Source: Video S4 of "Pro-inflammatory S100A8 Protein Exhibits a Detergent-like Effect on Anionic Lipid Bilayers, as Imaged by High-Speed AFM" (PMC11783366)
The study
The authors use purified human S100A8, a small calcium-binding protein linked to inflammation, and artificial lipid membranes of different compositions. They test whether and how the protein affects membranes, using dye leakage, electrochemical impedance and high-speed atomic force microscopy (HS-AFM). No cells are filmed.

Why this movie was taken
To allow comparison with the impedance data, a supported bilayer covering most of the mica was made from DOPC/DOPE/DOPS/CHOL (2/3/3/2; 30% DOPS, an anionic lipid). S100A8 was added to the fluid cell during imaging, to 10 µM, in HEPES/NaOH buffer, pH 7.4, about 22 °C, without added calcium. The exact injection moment on the clock is not stated. Single panel, no fluorescence: colour shows height, brighter being higher. The lighter field is the bilayer; the darker areas at the start are pre-existing membrane defects. Nominally one scan per 5 s; printed clock (h:min:s) runs from 00:00:00 to 00:12:20. Scale bar 400 nm.

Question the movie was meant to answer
Does the surface, both the bilayer and its gaps, change over time when S100A8 is present, and if so where and how?

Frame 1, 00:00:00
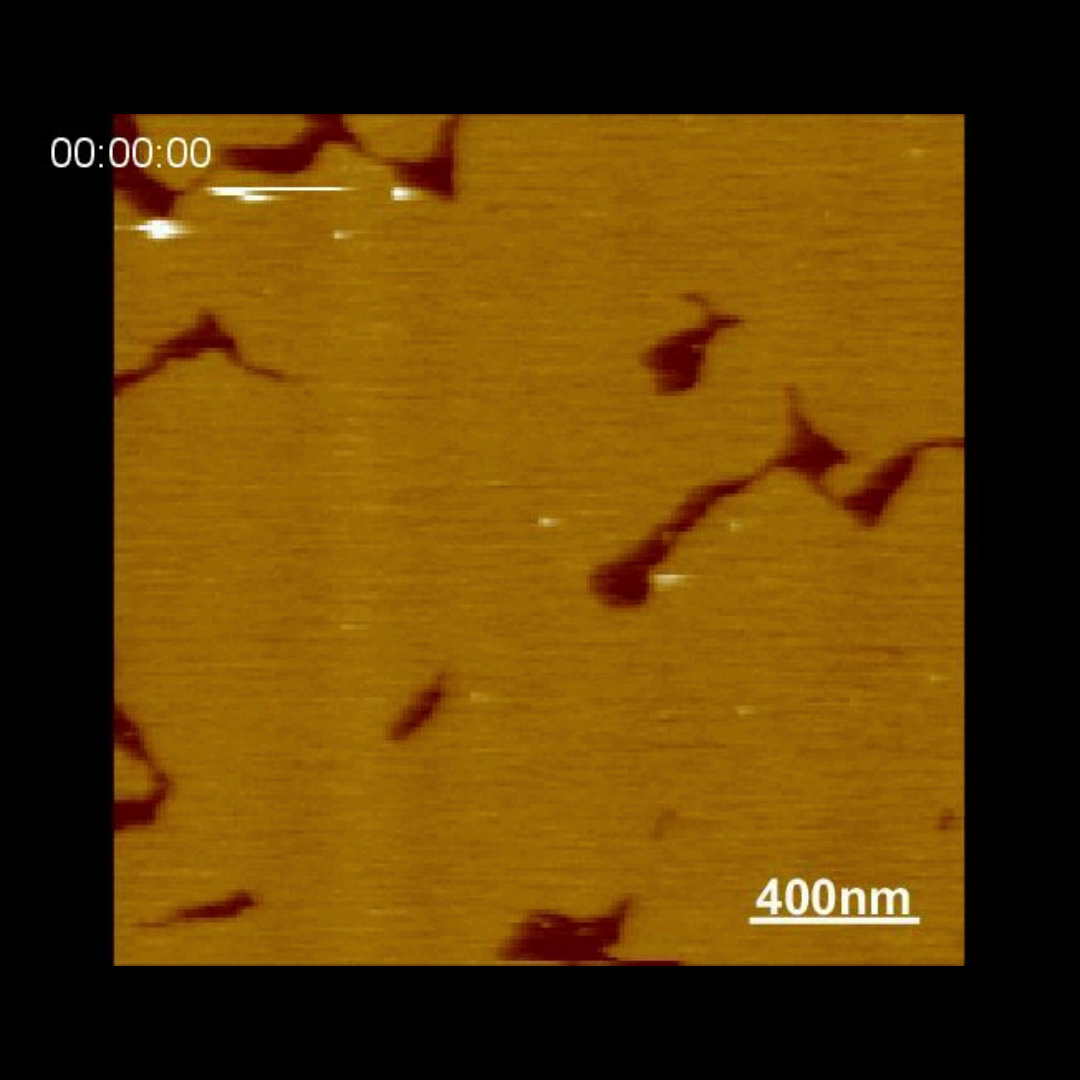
The system is a single lipid bilayer, about 4-5 nm thick in membranes of this type, resting on mica with a thin water layer between. Its dioleoyl lipids and cholesterol should form a fluid sheet at 22 °C, so the lipids can diffuse and the edges can, in principle, move. DOPS gives the surface negative charge. Such bilayers usually form when vesicles rupture and their patches merge; where merging stops, gaps remain, bordered by lipids that probably curl over to hide their tails from water.

The experiment asks whether S100A8 binds the flat anionic surface, attacks or stabilises these edges, opens new holes, or settles on mica inside the gaps. Without added calcium, the protein probably keeps its hydrophobic target-binding surface largely closed, so binding is not a given.

At this moment the bilayer is nearly continuous and evenly high. Its gaps are lobes roughly 100-150 nm wide, some linked by narrow necks, as expected where patches met incompletely. Their floors are mostly uniformly low, consistent with largely bare mica. A few raised specks could be unfused vesicles, loose lipid or protein; height alone cannot say. Because the injection time is unknown, this is a starting point, not a proven protein-free control.

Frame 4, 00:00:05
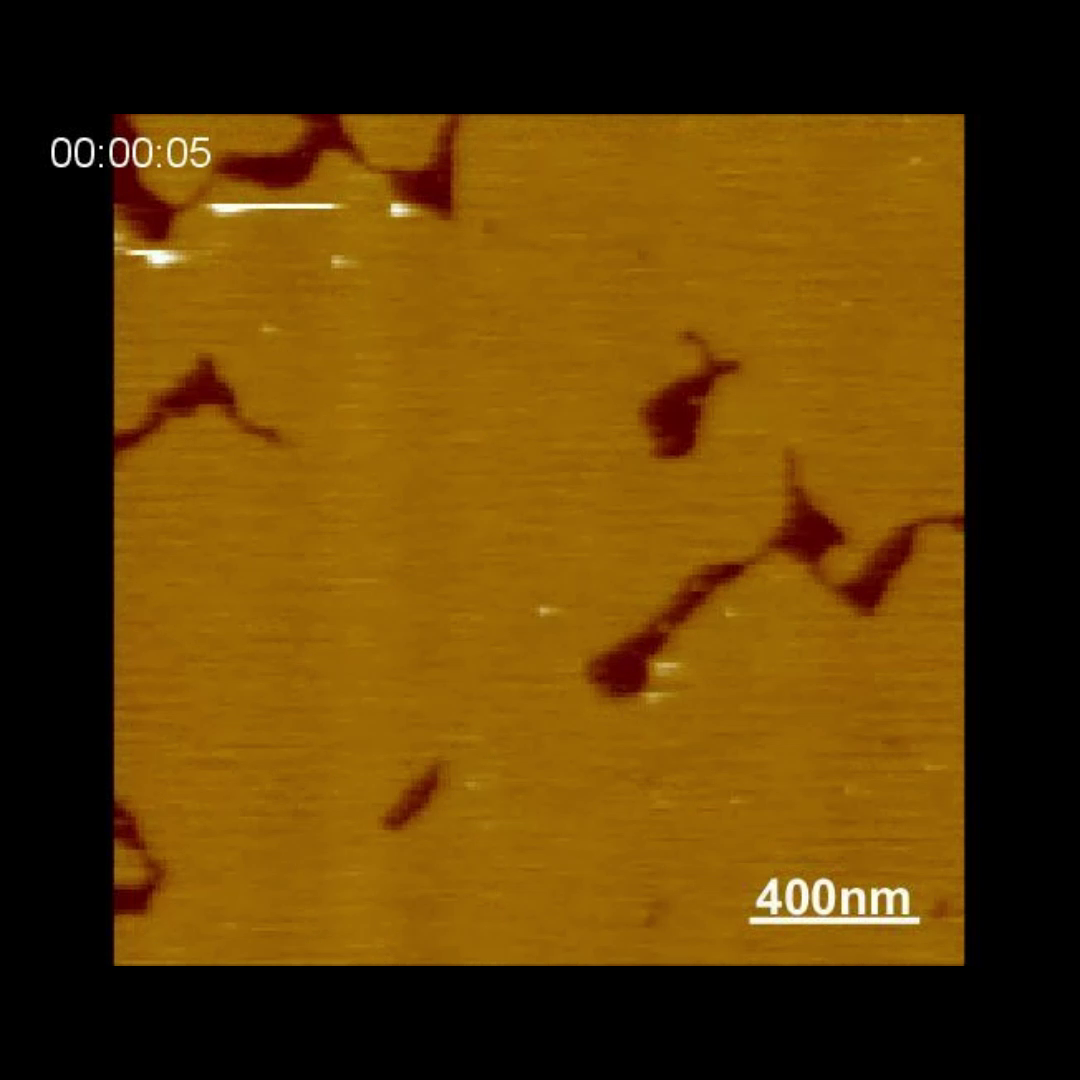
The bilayer and its gaps have not measurably changed over these 5 s: each lobe still in view keeps its shape, and even the thinnest necks stay open. The whole surface has shifted together and is stretched along the slow-scan direction, so the apparent lengthening of some gaps is sample drift, not membrane loss.

The persistence of the necks is informative. Line tension, the energy cost of an exposed bilayer edge, should round these gaps off, so their irregular outlines suggest that contact with mica holds the edges in place, even if lipids within the sheet remain mobile.

Most raised specks also keep their places relative to neighbouring gaps. A protein riding on single fluid lipids would normally wander far in 5 s, so these are probably anchored or larger deposits. A second speck beside the rounded lobe may be new, but one scan cannot establish binding. Gap floors remain mostly low, with no clear sign of S100A8 accumulating yet.

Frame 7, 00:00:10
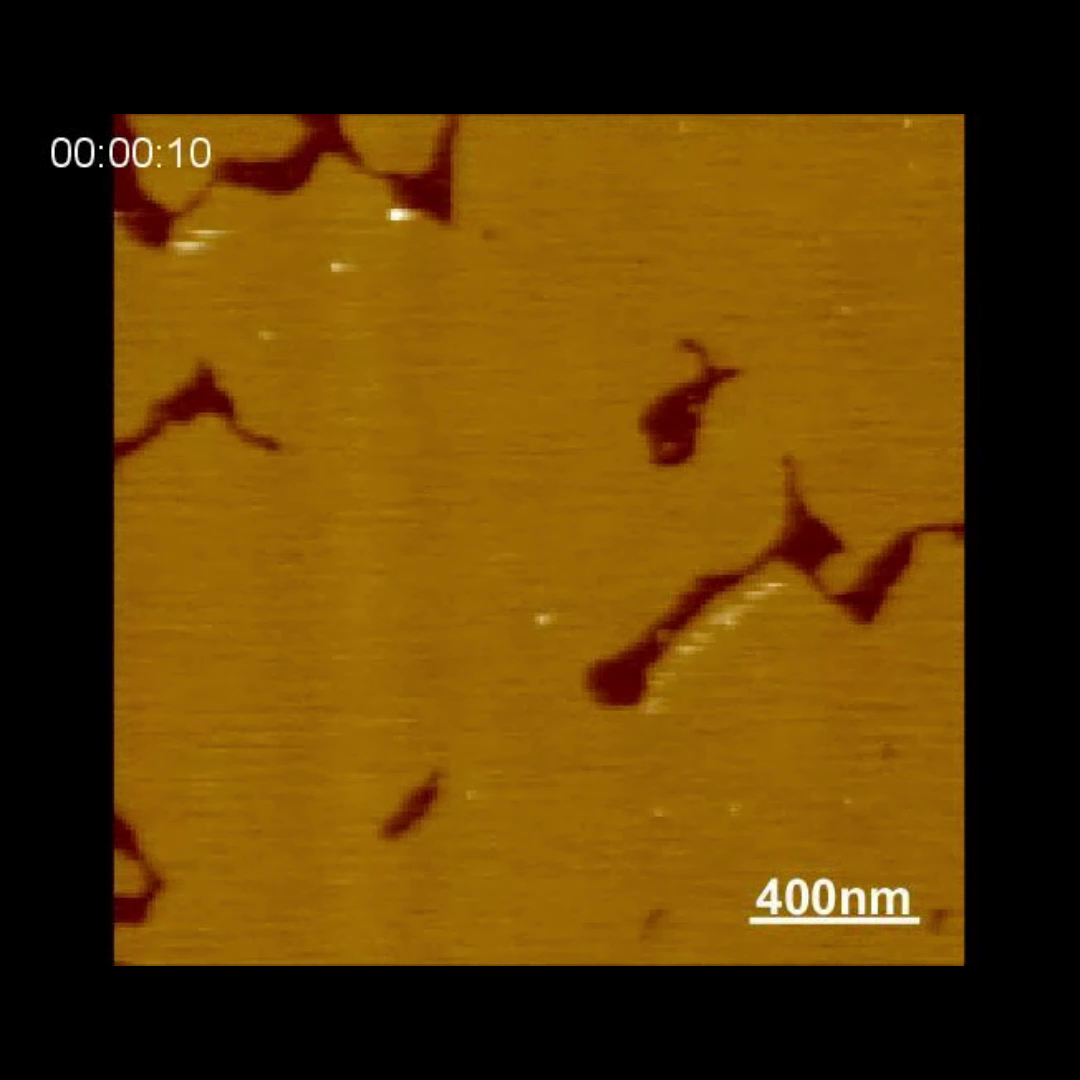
Raised material now lines one flank of the long linked gap, while the bilayer edge itself holds its shape. The earlier specks beside the rounded lobe have given way to a broken band roughly 400 nm long, lying on the membrane a short distance back from the edge and following its curve. This may be loosely held protein or lipid collecting near the edge, where packing is disturbed, or a flexible lipid strand swept along by the tip. A feedback overshoot as the tip climbs out of the gap is also possible, though other edges lack such a band. The second speck noted earlier therefore cannot be counted as a separate binding event.

In the isolated gap above it, small raised spots and a pale patch now interrupt the low floor. These could be S100A8 or lipid settling on mica, but one scan cannot tell. No new hole has opened in the intact bilayer.

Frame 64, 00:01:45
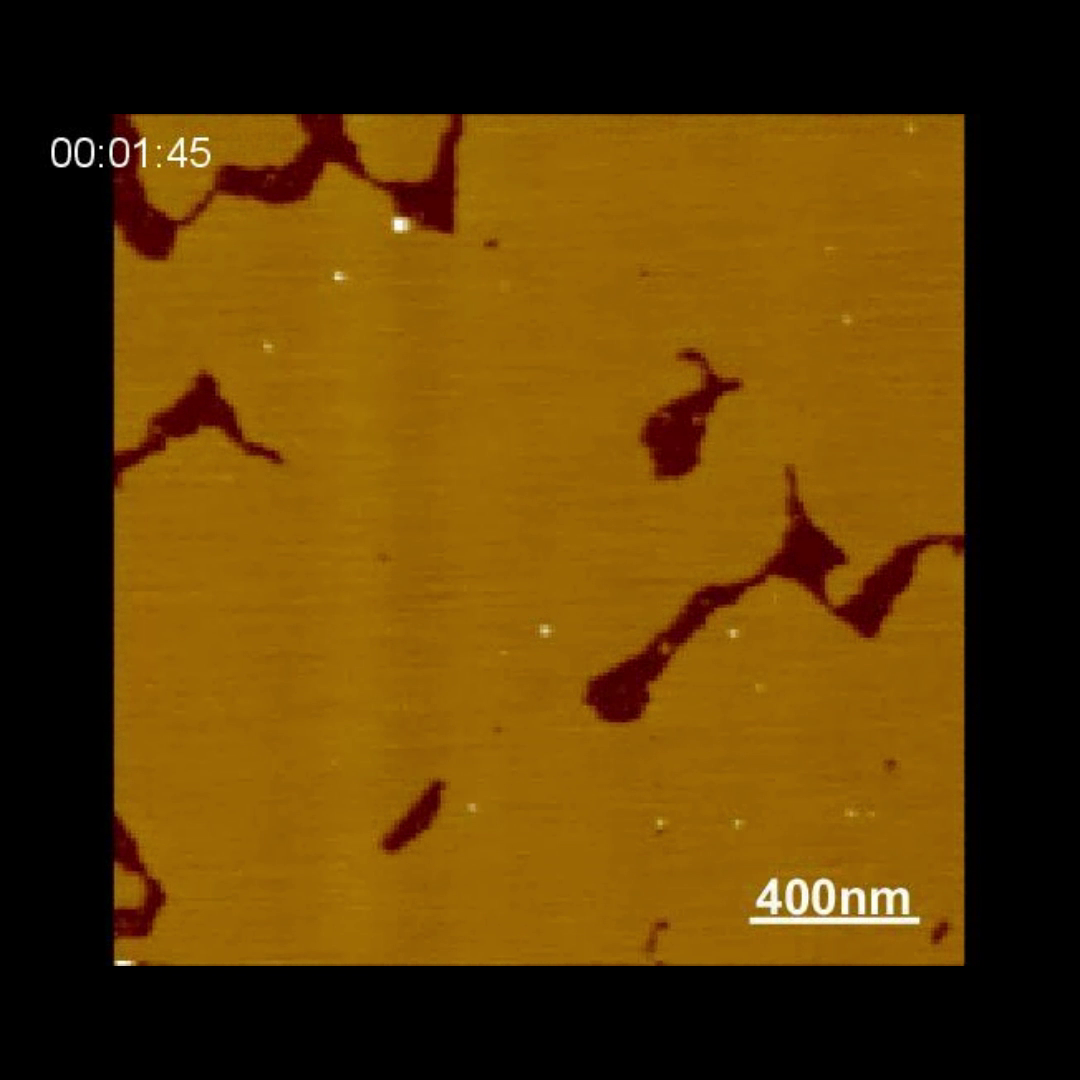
The bilayer keeps its architecture over these 95 s, with every major gap and neck persisting and no large new hole opening, but its edges may be starting to give way. From 00:00:30 to 00:01:45 the isolated and linked gaps together cover about 8% more area. The traced edges also sharpen in this interval, from about 17 to 12 nm, so better tip tracking could account for some or all of that gain.

The band beside the linked gap is gone by 00:00:25. Brief streaks then appear farther along the same flank and are gone by 00:00:55, so the band was not a stable S100A8 assembly. Loose lipid or protein dragged by the tip is likelier. Several isolated specks on the bilayer stay put throughout, supporting anchored deposits.

On the gap floors, the pale patch in the isolated gap did not last, but small raised spots persist there and in the neck above the rounded lobe. They may be S100A8 beginning to adsorb to mica, or leftover lipid; any accumulation is sparse. The tiny pits in the bilayer look darker and slightly larger, which sharper tracking could also produce.

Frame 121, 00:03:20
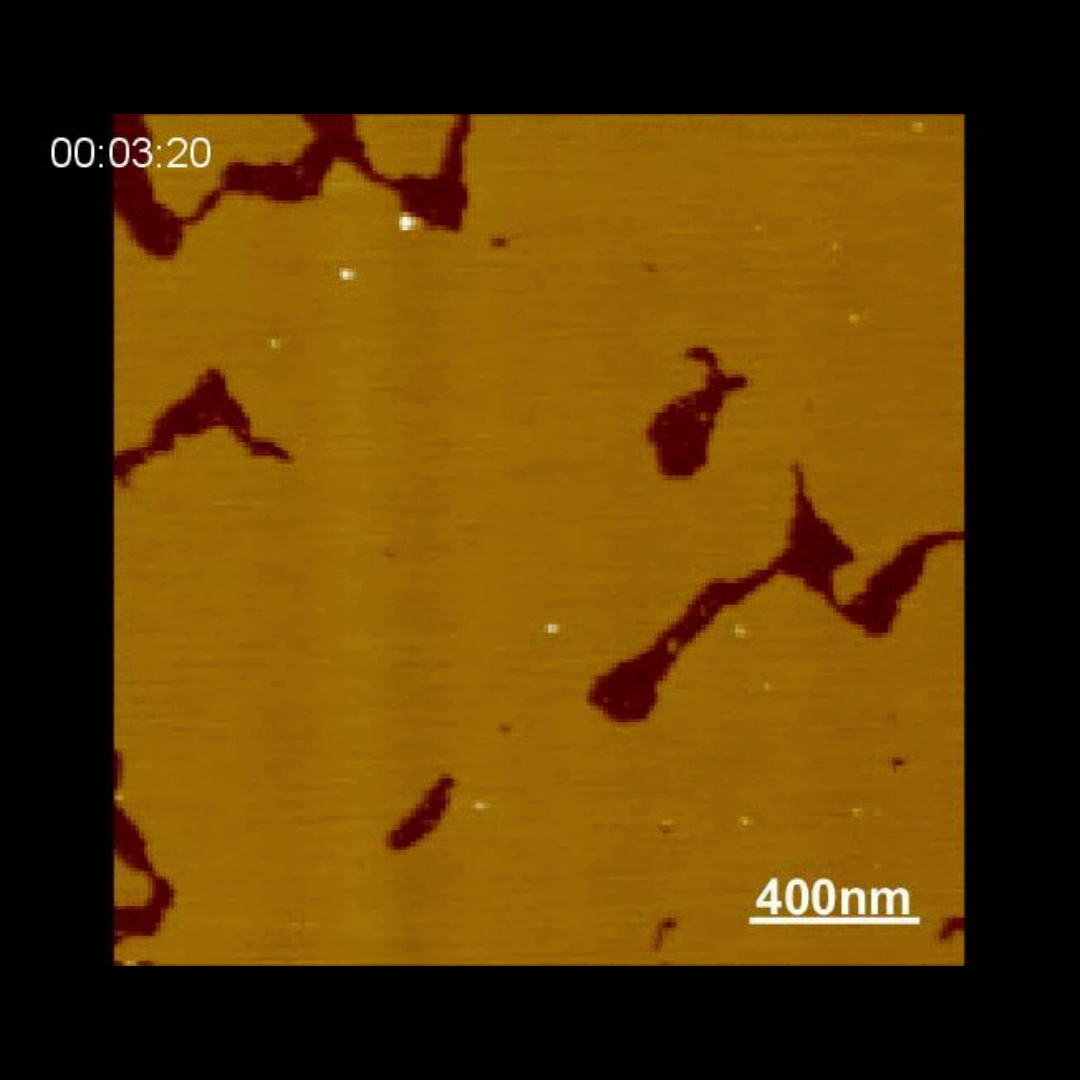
The bilayer is slowly losing lipid along its gap edges. Over these 95 s the isolated and linked gaps together gain about 9% in area, as their edges retreat by a median of about 3.5 nm, and the narrow neck at the hooked tip of the isolated gap widens from roughly 24 to 36 nm. The retreat is uneven, with some stretches giving way more than others while the overall shapes and the necks persist. Edge sharpness no longer changes in this interval, so blur does not explain the gain; a gradually sharpening tip could still contribute.

Lipid at an edge is bent and less well packed, so it is the likeliest place for a protein to loosen molecules into solution. S100A8 acting there is possible, but the tip scraping the edges would also widen gaps, and the movie has no protein-free comparison. No large hole opens in the intact sheet, so any attack is from the edges rather than through the flat surface.

The spot in the neck above the rounded lobe stays put, so that particle is probably anchored. In the isolated gap, small spots change in number and position between scans, as expected for weakly held protein or lipid. There is no S100A8 coat on the anionic surface.

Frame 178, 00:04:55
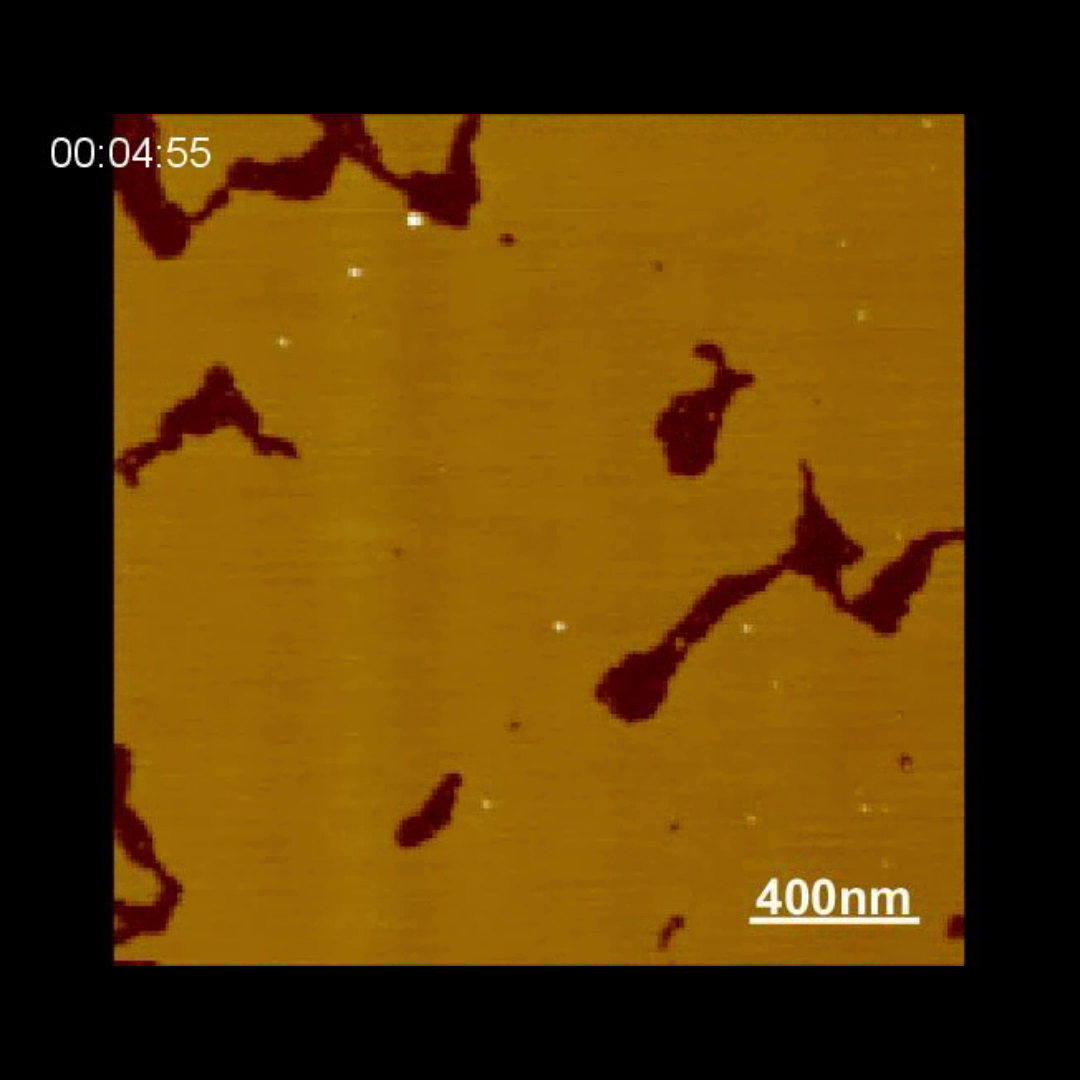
The gap edges keep retreating at a steady pace. The isolated and linked gaps gain about another 7% in area over these 95 s, which is roughly 1.5 nm of edge per minute, and the small elongated gap grows too. The gaps keep their irregular shapes as they widen, so mica contact may slow the edges and stop them rounding off, but it does not fix them. A near-constant retreat along most edges suggests lipid leaving molecule by molecule rather than in pieces. S100A8 loosening edge lipids would fit, as would slow wear by the tip.

Sparse material on the gap floors follows two behaviours. In the isolated gap, one spot near its narrow end recurs at the same place from scan to scan, as does the particle in the neck above the rounded lobe, so the earlier description of shifting spots applies only to the others. These two are probably held by mica or the bilayer edge, while fainter spots deeper in the gap come and go, consistent with weak adsorption or tip disturbance. S100A8 shows no clear net accumulation yet: the gap floors lie as far below the membrane as before, or slightly farther.

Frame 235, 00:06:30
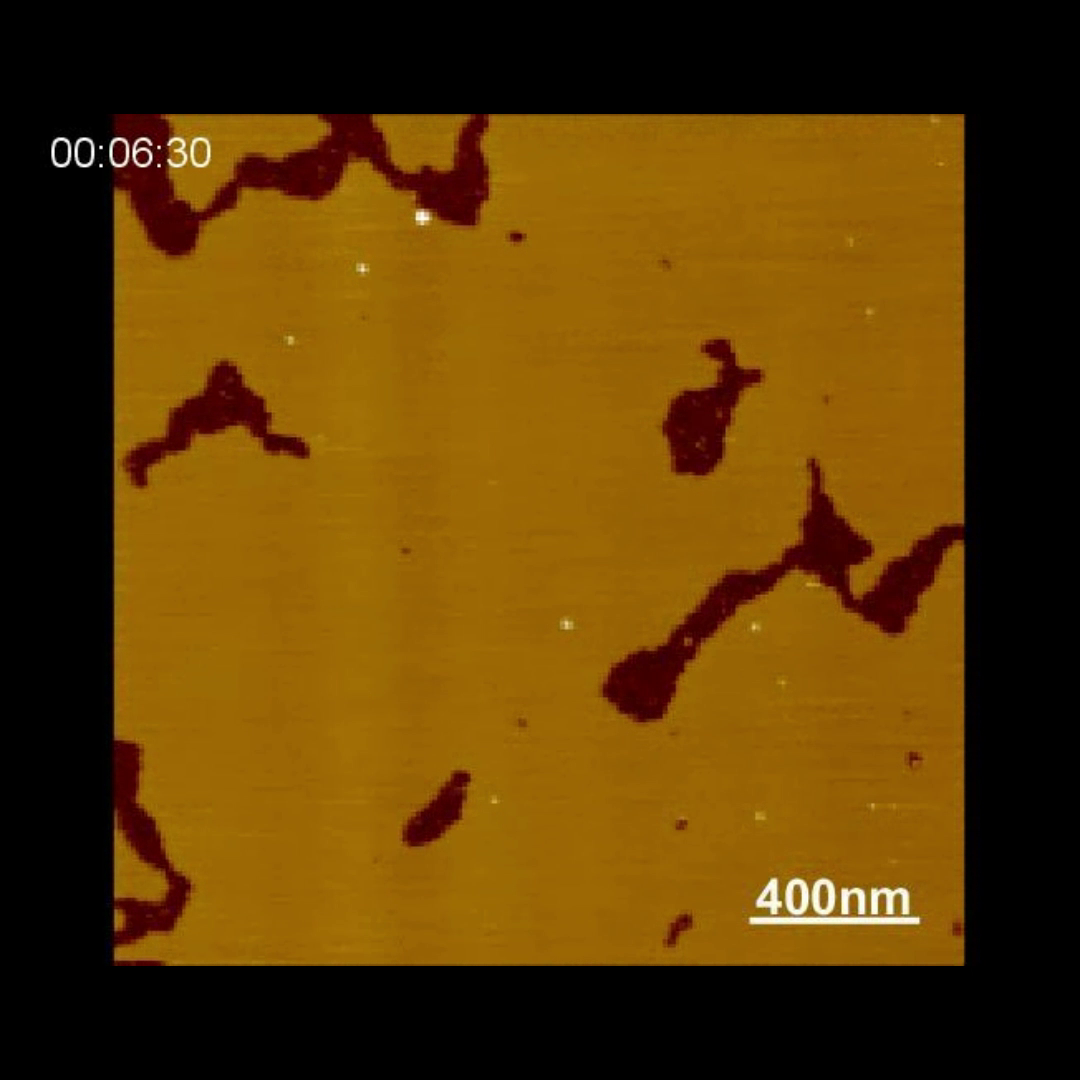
The bilayer is still eroding from its edges. Over these 95 s the isolated and linked gaps gain about 8% more area, and necks that began as thin channels are now around 50 nm across. Some tiny pits have also spread: those near the uppermost gap and between it and the isolated gap cover more ground than they did at 00:01:45. The flat DOPS-rich surface gains neither a coat nor a large new hole, so the membrane fails where an edge already exists. That is what a weak, detergent-like action on loosely packed edge lipids would look like; tip wear of the edges, or a sharpening tip, could contribute.

The exposed mica carries sparse, restless material. In the isolated gap, the spot near the narrow end still recurs while others appear and vanish deeper in. The latest scan shows a few extra spots there, which could be early S100A8 adsorption but is within the usual fluctuation. The particle in the neck above the rounded lobe has not moved, supporting firm anchoring. A short streak beside the linked gap appears in this scan alone, probably loose material caught by the tip.

